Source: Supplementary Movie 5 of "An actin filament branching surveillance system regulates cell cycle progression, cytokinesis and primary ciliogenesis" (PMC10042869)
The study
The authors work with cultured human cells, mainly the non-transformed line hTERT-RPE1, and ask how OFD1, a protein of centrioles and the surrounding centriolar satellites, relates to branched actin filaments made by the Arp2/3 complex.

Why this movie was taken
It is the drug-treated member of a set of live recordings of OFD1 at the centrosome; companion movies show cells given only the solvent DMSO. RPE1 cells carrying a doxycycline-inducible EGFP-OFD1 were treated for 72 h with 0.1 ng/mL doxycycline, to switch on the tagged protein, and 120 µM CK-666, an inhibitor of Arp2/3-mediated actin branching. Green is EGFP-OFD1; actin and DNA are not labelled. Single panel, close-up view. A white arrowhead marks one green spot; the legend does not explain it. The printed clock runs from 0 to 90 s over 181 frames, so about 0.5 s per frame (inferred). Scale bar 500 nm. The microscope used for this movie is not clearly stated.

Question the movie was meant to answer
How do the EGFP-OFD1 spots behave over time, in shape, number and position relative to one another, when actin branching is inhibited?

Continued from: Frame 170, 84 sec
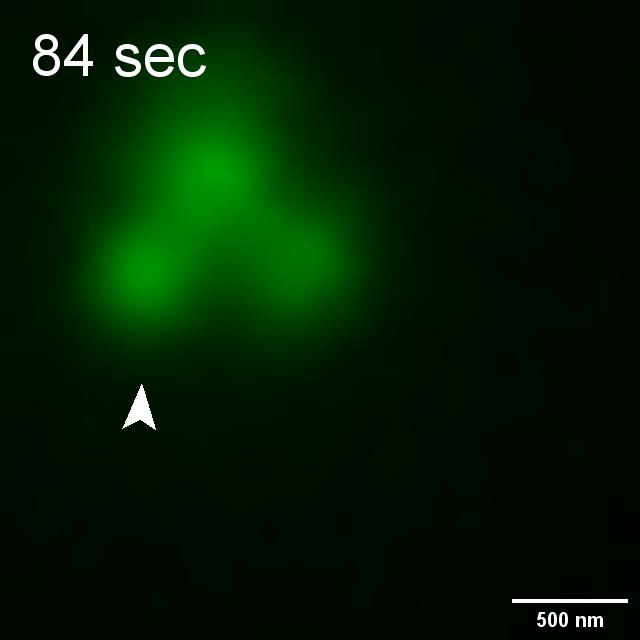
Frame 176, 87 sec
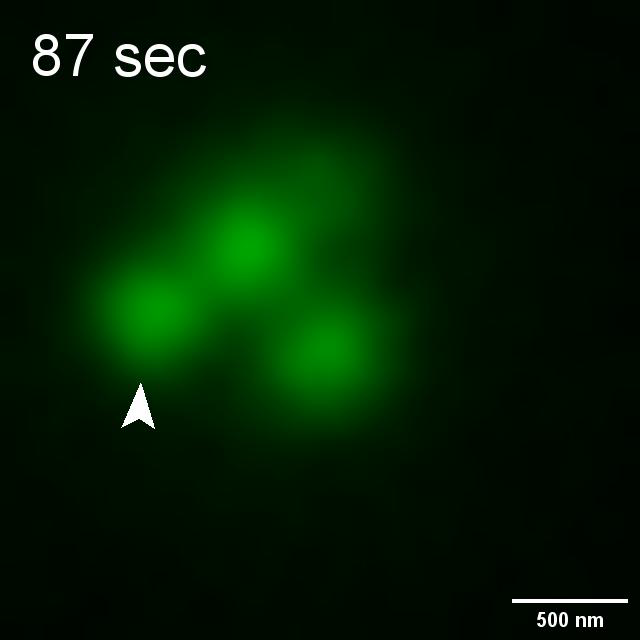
The OFD1 assembly recoils, undoing much of the large turn it made by 84 s. It creeps a few degrees further until about 85 s, then swings back: the arrowed arm turns about 14° and the third arm about 8° within half a second, after which both ease onward. Net returns are about 20° and 7°, and the middle and third foci travel back 0.35–0.4 µm, the arrowed focus less than 0.2 µm. Such a recoil fits released or opposing microtubule forces on the centrosome; drift alone would not rotate it.

The hinge springs open again, from about 80° to 93°, so even its tightest bend was reversible. That favours elastic linkage, although the arrowed–middle spacing shortens slightly, to just under 0.5 µm, leaving room for tilt.

The weaker OFD1 swings back roughly 35–40°, further than the arms and again consistent with loose attachment. The third focus fades at 85 s, then returns compact and bright, so its earlier elongation was probably defocus rather than splitting. With branching inhibited, all three foci remain separate.

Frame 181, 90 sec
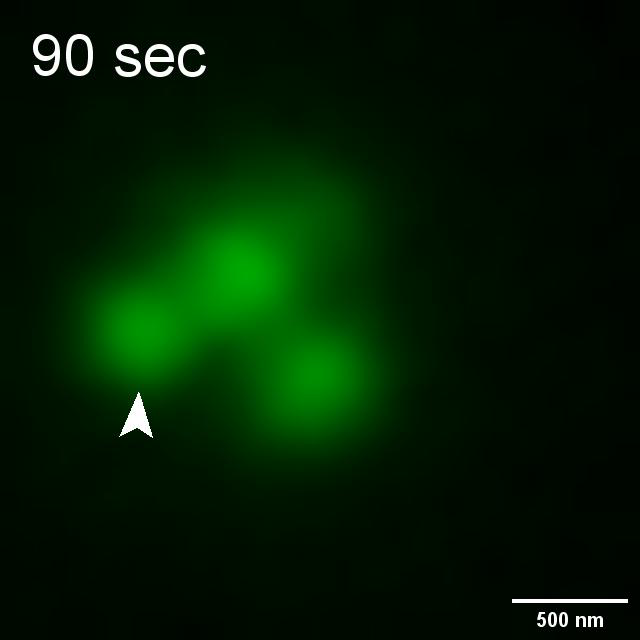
The OFD1 assembly ends the recording with one more turn and partial recoil, almost as one piece. The arrowed arm rotates about 9° and the third about 8° by 88 s, then both swing back by roughly half or more, leaving net turns of only about 2–4°. The angle between them stays within a few degrees of 93°, so the reopened hinge keeps its shape; the arrowed–middle spacing holds at about 0.5 µm, while the third moves out to about 0.6 µm at 88 s and returns to 0.57 µm. Brief opposing microtubule forces or random jostling could produce this; the roughly 0.1 µm shift shared by all three foci could equally be drift.

The weaker OFD1 swings the same way, by about 15–20°, and returns much of the way, supporting attachment.

Over 90 s with branching inhibited, the three foci rock, flex and recover without a seen fusion, split or departure. The DMSO companions behave differently: in one cell two foci about 0.4 µm apart round up into one between about 60 and 67 s, and in another a single focus elongates from about 40 s and has split into two by about 80 s. The contrast fits the idea that branched actin helps OFD1 foci remodel, but those cells were shown because of their events, so these few recordings cannot establish that CK-666 is the cause. Which foci are centriolar needs another marker.

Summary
OFD1 marks centriole distal ends and centriolar satellites in other work (PMC9484695). Here EGFP-OFD1 forms three foci plus a weaker deposit, after 72 h in CK-666. These behave as a linked, compliant assembly. It rocks in brief turns, and from 18 to 26.5 s these add up to about 45° for both arms, nearly as one piece. It is calmer from 29 to 41 s, then turns back by nearly 20° by 52 s. It bends between 52 and 64 s, as the third focus swings around the middle one. Between 79 and 85 s the arrowed arm turns about 40° but the third only about 20°, closing the angle between them to about 80°; by 87 s it has recoiled and reopened to about 93°. At 90 s the layout resembles the start. Rotation argues against drift alone, but the turning looks statistically like random rotation, its spread growing steadily with time over several seconds. Microtubule or motor forces are therefore possible but not required, and nothing labels them. The third focus dims and draws nearer the middle one when the assembly turns one way and reverses when it turns back, so part of the apparent bending is probably tilt in depth. Total signal falls only about 10%, probably by bleaching, with a passing loss of focus at 84–85 s.

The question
Largely answered for this cell. With branching inhibited, the three main foci stay compact and their number does not change (0, 24, 52, 79 and 90 s). I saw no fusion, lasting split or departure. The third focus twice comes within about 0.45 µm of the middle one and briefly blends into it, near 27 and 46 s, but separates again within about a second. The arrowed and middle foci stay about 0.5 µm apart throughout, while the middle-to-third distance varies between roughly 0.43 and 0.62 µm and the angle between the arms between about 80° and 110°. The DMSO companions do show remodelling: in one, two foci about 0.4 µm apart become one by about 67 s; in another, one focus splits into two about 0.6 µm apart by 90 s. The contrast agrees with a role for branched actin in fusion and fission, but the companions were chosen to show those events. One cell per event and projected positions cannot prove that CK-666 causes the stability; event counts across many cells would.

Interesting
1. The arrowed–middle spacing is constant to within measurement error, unlike the middle–third spacing. The first pair could be distal ends of an engaged mother and daughter centriole, and the third a looser centriole or satellite cluster. The difference is clear, but the identities are a guess: foci that merge and split in the DMSO cells are easier to explain as satellite-like granules, which fuse and split in other work (PMC7326281), than as centrioles. Centrin, distal-appendage and PCM1 markers, with 3D tracking, would test this.

2. The assembly turns abruptly and can spring back, most clearly at 80–87 s. Elastic tethers, opposing microtubule forces or random cytoplasmic jostling could do this. I am sure of the motion, but not of its cause. Imaging microtubules, nocodazole or dynein inhibition, and fiducial beads to remove drift would help, alongside matched DMSO recordings. In lymphocytes, Arp2/3-made actin at the centrosome tethers it to the nucleus (PMC4802043), so looser tethering under CK-666 is also worth testing.

3. The weaker OFD1 usually swings with the arms, sometimes farther, and stays nearby as a broad arc with a brighter outer end. It could be tethered satellites, or a fourth, weakly loaded centriole in a duplicated centrosome. Confidence is low because it is blurred and varies with focus. PCM1 and SAS-6 labelling, cell-cycle staging and FRAP could distinguish these.

